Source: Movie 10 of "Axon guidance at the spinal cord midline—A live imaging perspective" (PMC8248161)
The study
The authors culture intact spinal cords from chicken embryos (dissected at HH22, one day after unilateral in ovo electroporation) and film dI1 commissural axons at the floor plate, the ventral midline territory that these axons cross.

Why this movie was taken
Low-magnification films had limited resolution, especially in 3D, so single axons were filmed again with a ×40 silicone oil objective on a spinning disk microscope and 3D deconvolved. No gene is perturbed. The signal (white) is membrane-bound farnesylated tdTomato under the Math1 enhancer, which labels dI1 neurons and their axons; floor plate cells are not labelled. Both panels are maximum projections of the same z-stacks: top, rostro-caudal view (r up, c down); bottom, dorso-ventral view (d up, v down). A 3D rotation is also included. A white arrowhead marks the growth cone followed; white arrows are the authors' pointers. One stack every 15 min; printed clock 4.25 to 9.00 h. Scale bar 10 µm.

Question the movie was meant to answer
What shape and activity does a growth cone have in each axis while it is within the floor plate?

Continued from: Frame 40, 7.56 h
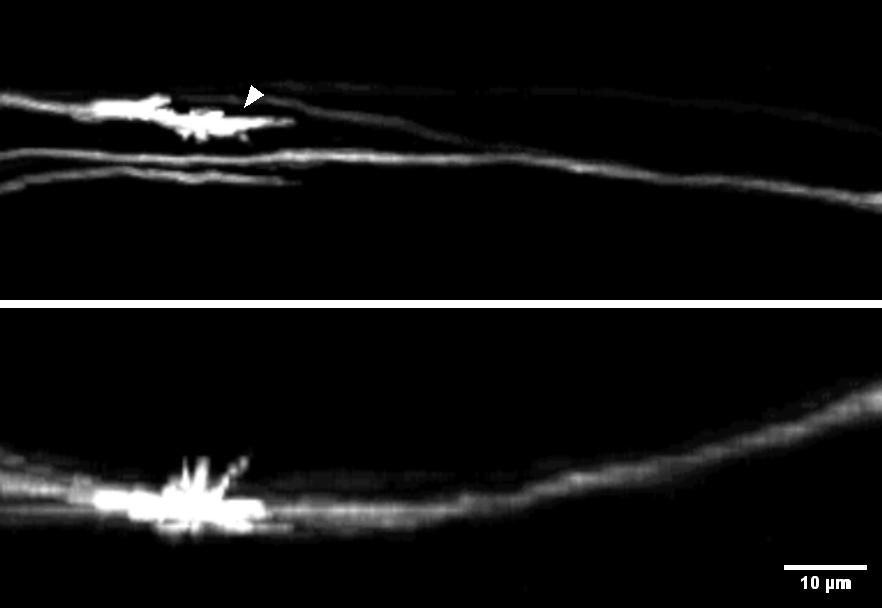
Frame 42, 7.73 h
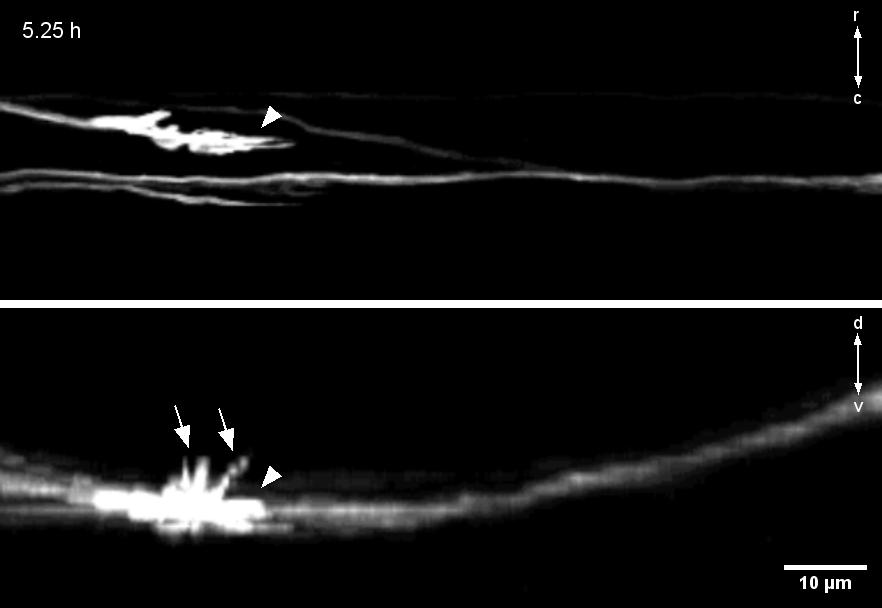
The dI1 growth cone has still not advanced: the turn ends here, back at the starting rostro-caudal view of the 5.25 h stack. The bumps on its caudal edge in the oblique view were foreshortened dorsal spikes, and they now disappear into the body.

Seen face-on, the growth cone is about 24 µm long but only some 3 µm wide at its front, which resolves into near-parallel strands ending in fine forward fingers. Its actin-based protrusion is thus probably split between advance along the path and dorsal probing of the floor plate cells, with little rostro-caudal exploration apart from the rear side stub. From other work, fixed commissural growth cones between floor plate basal processes are likewise elongated dorso-ventrally (PMC7775108). Gaps of about 3 µm separate this one from the bright and dim axons.

The entry-side axon diverges caudally out of the imaged volume. The faint curved strands between it and the bright axon probably belong to the dim growth cone that straddled the bright axon at 5.00 h.

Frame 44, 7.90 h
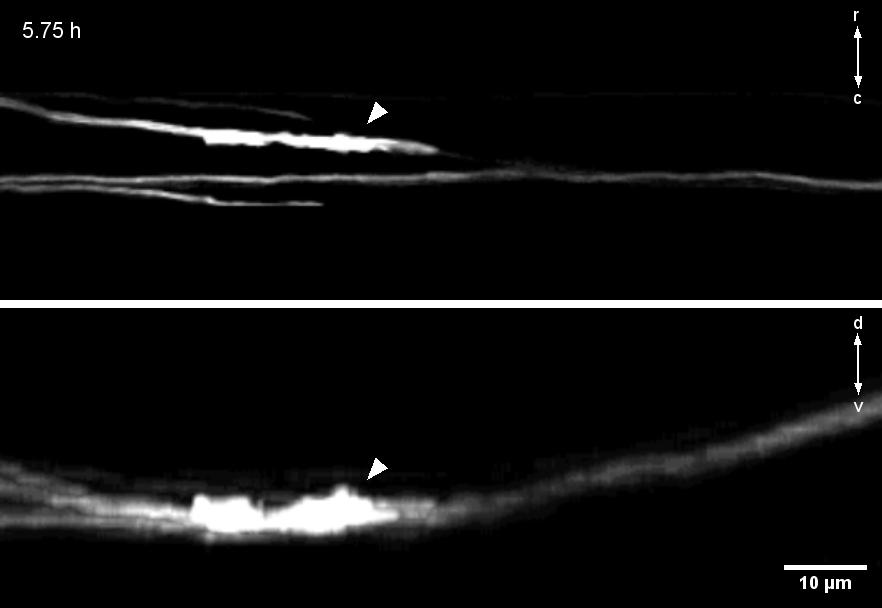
By 5.75 h on the printed clock, the followed dI1 growth cone has advanced in earnest: its front gained about 8-10 µm in each 15 min. Its rear, nearly static before, moved up about 9 then 4 µm, leaving a thinner shaft that microtubules have probably consolidated.

Its dorsal spikes were temporary. By 5.50 h only one narrow spike and a blunt knob remained, and now low bumps are left, so individual probes probably last no more than about 15-30 min. The rear side stub has been absorbed, and the body is a slim rod with a dorso-ventral constriction midway. Protrusion now seems directed mainly forward.

At 5.50 h the tip meets the dim axon that slants across its path. By 5.75 h the growth cone has advanced along that axon's course, and the stretch that used to run free is lost against the bright body. A faint thread continues ahead on the same line, so the growth cone has probably begun to follow this earlier axon, although touching is below the resolution.

The faint thickening along the bright axon moved onward too, so the curved strands at 5.25 h were probably that travelling growth cone.

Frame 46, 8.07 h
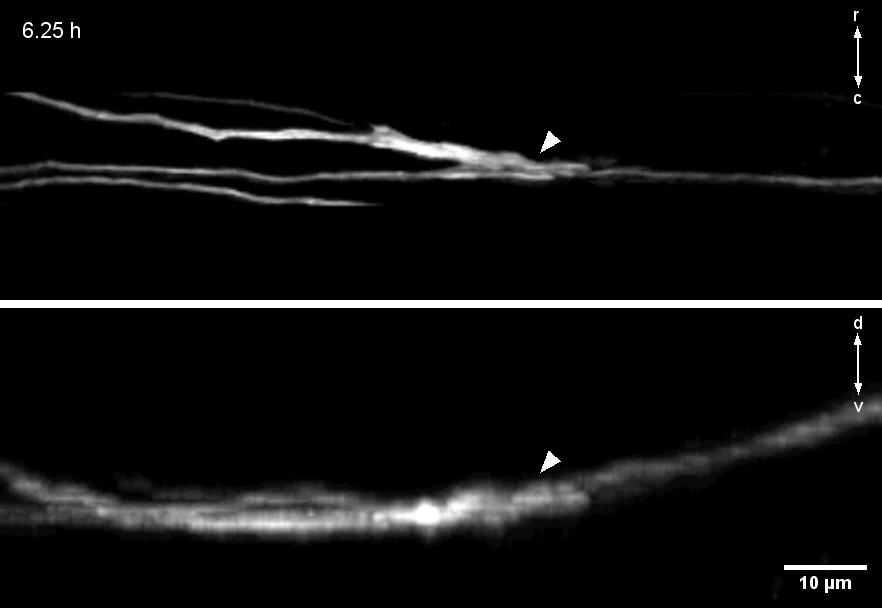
By 6.25 h on the printed clock, the followed dI1 growth cone has reached the bright axon and started climbing the far side of the floor. Its front gained about 11 µm, then about 7 µm, as it angled caudally along the line the dim axon had taken. Two fine leading fingers now lie against the bright axon at similar depth. The growth cone has probably passed from floor plate or basal lamina support to sharing axonal surfaces, first the dim axon and then the bright one, perhaps through adhesion molecules, although touching is below the resolution.

A ragged rostral lobe, absent at 5.75 h, stood out by about 2 µm at 6.00 h and has shrunk to a small rear bump. The dim axon now runs into this bump, so the lobe may mark a contact with that axon as much as free rostro-caudal probing. The front was advancing fast while the lobe was out, so side protrusion does not always slow it. The rear has now caught up, leaving a thin shaft. The body's membrane signal is less concentrated while neighbouring axons keep their brightness, perhaps because the growth cone has spread and tapered.

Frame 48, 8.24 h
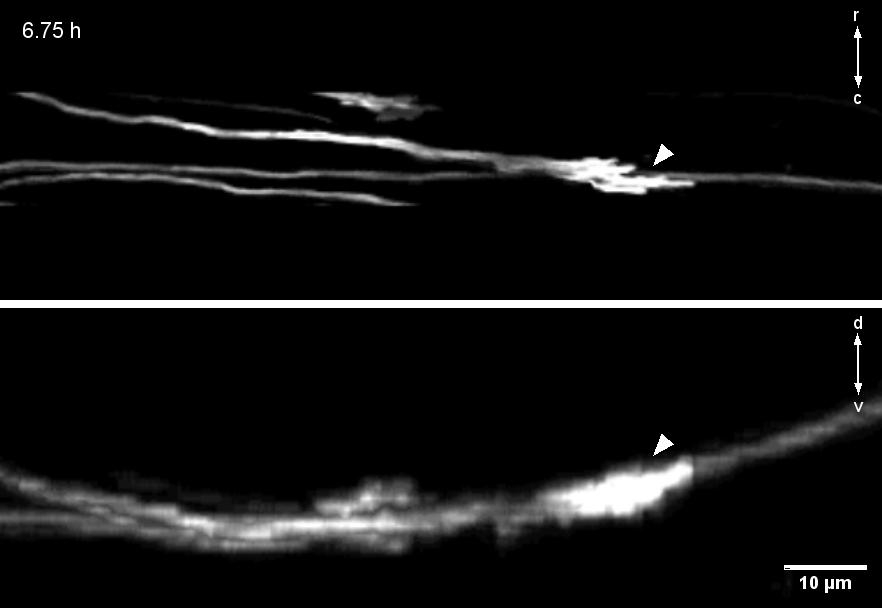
By 6.75 h on the printed clock, the followed dI1 growth cone has contracted into a compact, multi-fingered form while continuing along the bright axon and up the far side. Its front gained about 13 µm in 30 min, but its rear caught up faster, shortening it from roughly 26 to 17 µm. Concentrated membrane probably explains much of its brighter signal. Behind it, the dim axon now joins the followed shaft, supporting fasciculation between the two.

At 6.50 h fingers splayed around the axon, one angling caudally; by 6.75 h that finger is gone and several blunter ones span about 4 µm rostro-caudally. This is renewed probing, but no broader than the split at 5.00 h, so it is not clearly the enlargement that other work reports at the floor plate exit (PMC7946425). The exit is not marked here, and no rostral turn has begun.

A ventral process, about 3 µm long, stayed in place as the body moved on. It may be a basal lamina attachment, seen in two successive stacks. Another splayed growth cone has entered from the rostral side, partly dorsal to the axon band, showing that protrusive shapes also occur earlier along the crossing.

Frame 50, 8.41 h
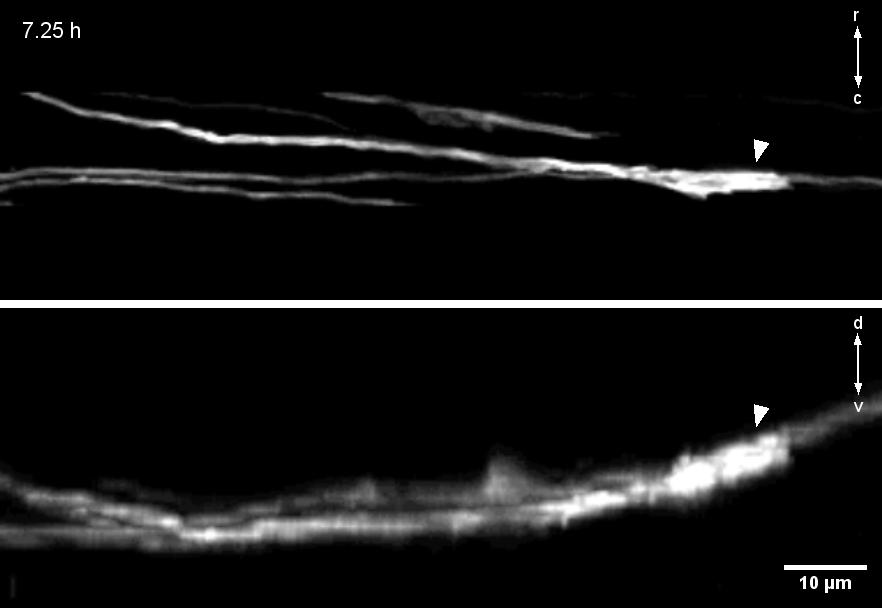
The followed dI1 growth cone advances in two steps as it climbs the far side of the floor plate: it reaches forward, then fills in behind. By 7.00 h a thin leading finger had shot about 10 µm ahead, slightly caudal to the bright axon, with the body stretched behind. By 7.25 h that tip had gained only about 1 µm more, but the blunt body had caught up and realigned with the axon. Probably a filopodium explored and adhered, then the body moved into the path. The finger's brief separation suggests loose, intermittent fasciculation. A caudal lobe became a rear corner as the body passed it; no rostral turn has begun.

The ventral process is gone by 7.00 h, so like the dorsal spikes it lasted no more than a few stacks.

The rostral newcomer's tip moved about 6, then 15 µm, becoming slender while a ragged patch stayed behind. It either remodelled or was overtaken by another growth cone. A dorsal spike of about 4 µm, probably from this group, indicates that dorsal probing recurs mid-crossing.

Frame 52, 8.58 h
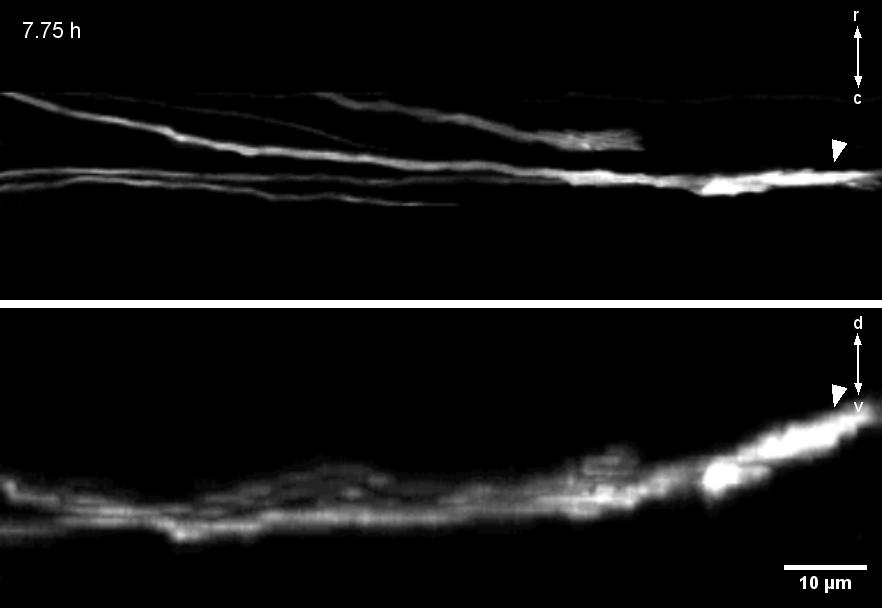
Having filled in behind its last reach, the followed dI1 growth cone stretches again as it climbs the far side of the floor plate. By 7.75 h on the printed clock its front has gained about 10 µm, more in the first 15 min than the second, though it now meets the edge of view. Its rear moved only about 1 µm, leaving a bright bulb at its ventral, caudal corner. That bulb probably marks membrane still anchored by adhesion, while actin-driven protrusion carries the front along the bright axon. A parallel caudal process seen at 7.50 h has largely withdrawn, and no rostral turn is visible.

The rostral newcomer does the opposite: its slender tip gained only 3-5 µm and broadened into a brush of parallel fingers. The ragged patch behind is gone, so it either caught up as a second growth cone or was reabsorbed. The earlier dorsal spike persisted through 7.50 h, then disappeared; dorsal strands now lie level with the brush, so dorsal probing may have moved forward with it.

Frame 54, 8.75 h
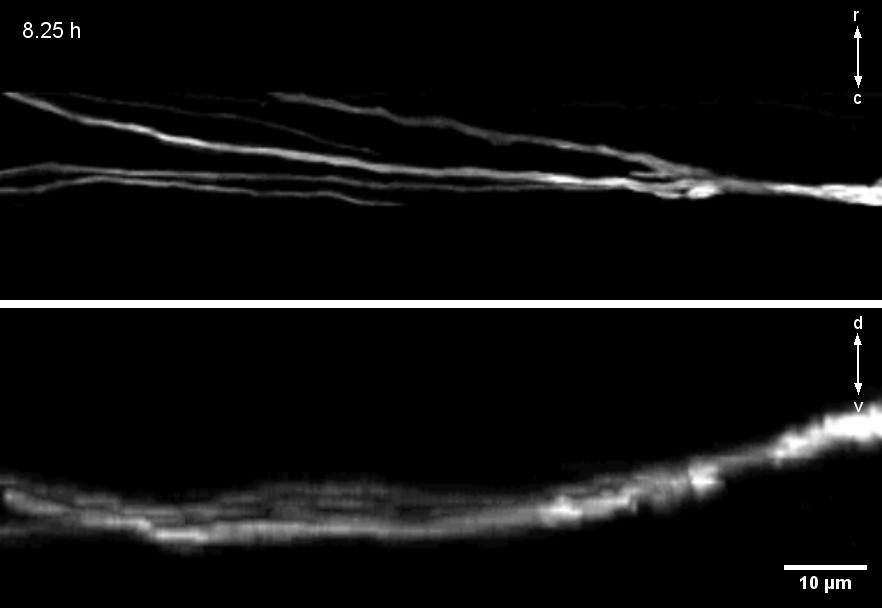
The followed dI1 growth cone releases its anchored rear and leaves the field up the far side of the floor plate. By 8.00 h on the printed clock, its trailing bulb had emptied into a small lump and thin strands. The main body gathered about 9 µm farther on as a thick, blunt mass, probably through adhesion release and contraction. The marked dorsal spike at 8.00 h, faint and only a few micrometres long, is gone by 8.25 h. It stands at nearly the same place where the first growth cone bore its dorsal filopodium at 4.25 h. In a companion film of this study, growth cones also reach toward the floor plate cell bodies just before exit, so this place may lie near the exit, though no boundary is marked. By 8.25 h the body has thinned while its rear barely advanced; its front, and any rostral turn, lie out of view.

The rostral newcomer first sent a finger about 5 µm beyond its brush. It then met the bundle through a forked end, losing its dorsal strands, probably as fasciculation replaced probing of floor plate cells. The lump left on the bundle stays put, so it could be residual membrane or another growth cone.

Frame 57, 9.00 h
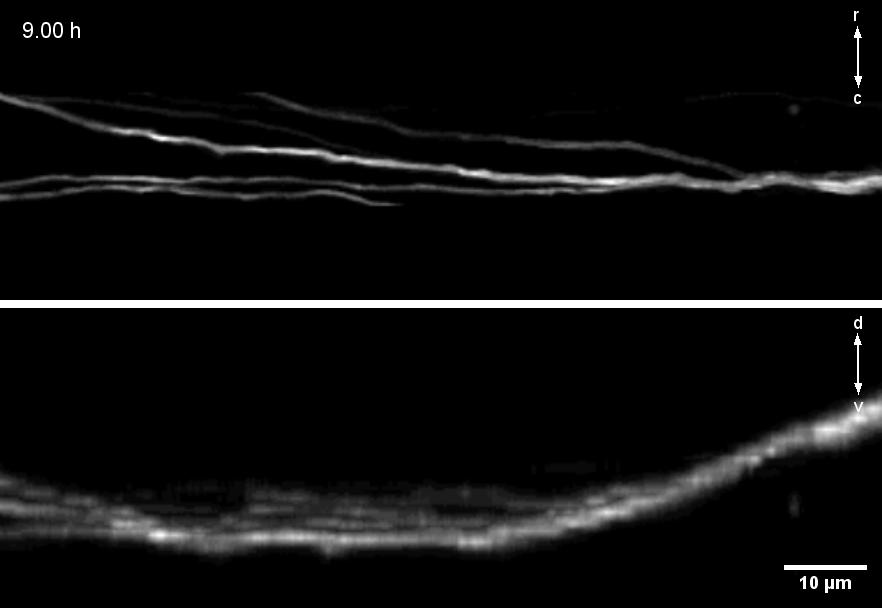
A second dI1 growth cone now completes the crossing along the axon bundle, while the followed one, already out of view by 8.50 h on the printed clock, leaves only shaft. The bundle's thickening, most likely the rostral newcomer's growth cone, climbs the far side by about 8 and then 6-7 µm per 15 min. A parallel finger at 8.50 h and a low dorsal bulge at 8.75 h are gone by 9.00 h, leaving a slim profile. The lump I suggested might be residual membrane shrinks to a brief caudal hook and disappears by 8.75 h, so it was either resorbed or carried onward.

The newcomer's shaft thins, and its junction with the bundle shifts about 7 µm forward. It has probably unzipped under tension from its advancing growth cone, so fasciculation remains adjustable. The bundle's new waviness may reflect changing tension or tissue movement. Neither growth cone makes a rostral turn within view.

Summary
DI1 growth cones cross the floor plate by pushing out protrusions, advancing and leaving a thin axon behind, probably through actin-driven extension followed by microtubule consolidation. At 4.25 h (printed clock) one growth cone was already climbing the far side. The followed one was well inside the field by 4.75 h, settled ventrally and split into two lobes at 5.00 h. By 5.25 h the caudal lobe led, the body had elongated and several spikes projected dorsally; the rotation showed this single stack from all sides. Those spikes were largely gone by 5.75 h as the growth cone advanced 8-10 µm per 15 min. It met a dim earlier axon at 5.50 h and followed its course to the bright axon, which it ran beside from 6.25 h while climbing the far side. It compacted by 6.75 h, then alternated reaching forward with filling in, and was out of view by 8.50 h. Its front averaged about 30 µm per hour between 4.75 and 7.50 h, close to the 26 µm per hour reported for control dI1 axons (PMC7946425). Another growth cone joined the bundle and had probably nearly crossed the field by 9.00 h. Floor plate cues were not tested, and no rostral turn was seen.

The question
The movie answers this partly: clearly for one growth cone, but without numbers across many. At 5.25 h, mid-crossing, the growth cone was about 24 µm long and about 3 µm wide rostro-caudally at its front. Its body was about 4 µm deep dorso-ventrally, reaching about 8 µm where separate dorsal spikes of about 4-5 µm rose from it, with only short ventral bumps. The rotation (frames labelled 5.27 and 6.88 h) shows that these spikes truly point dorsally. A thin axon in the same stack looks about 1 µm by 2 µm, so axial blur explains part of the body's depth, but not the spikes. Activity was intermittent: rostro-caudal lobes appeared at 5.00 and 6.00 h, and dorsal spikes came and went within about 15-30 min. By 6.25 h it was a tapered form beside another axon. The floor plate border is not marked, so its shape cannot be tied to the exit, and 15 min sampling misses faster turnover.

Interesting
1. The growth cone split at 5.00 h and was slim again within half an hour. In a companion film of this study a growth cone split around a floor plate basal foot and was single half an hour later, so the cleft here may also hold one. The front slowed to about 5 µm per 15 min while split, but it gained about 11 µm with a side lobe at 6.00 h and only 1 µm without one at 7.25 h, so a simple trade-off between probing and speed is not supported. Confidence in an obstacle is low. Filming labelled floor plate cells and many growth cones every minute would test it.

2. The growth cone's substrate probably changed. It travelled in its own lane at 5.25 h, met the dim axon at 5.50 h and the bright one by 6.25 h. The dim axon later joined its shaft, and the newcomer's junction shifted forward as if unzipping. Fasciculation may be adjustable during crossing. I am fairly sure of the geometry, not of adhesion. Two-colour sparse labelling, super-resolution imaging and blocking axonal adhesion molecules would test it.

3. Dorsal probes outreached ventral ones at 5.25 h, although a ventral process of about 3 µm appeared at 6.50 h. Filopodia may read cues among floor plate basal processes, which in other work form corridors and a net-like roof over the axons (PMC7775108), while basal lamina limits ventral reach. The asymmetry is clear in one stack; its cause is a guess. Labelling floor plate cells and laminin, then disrupting either, would test it.

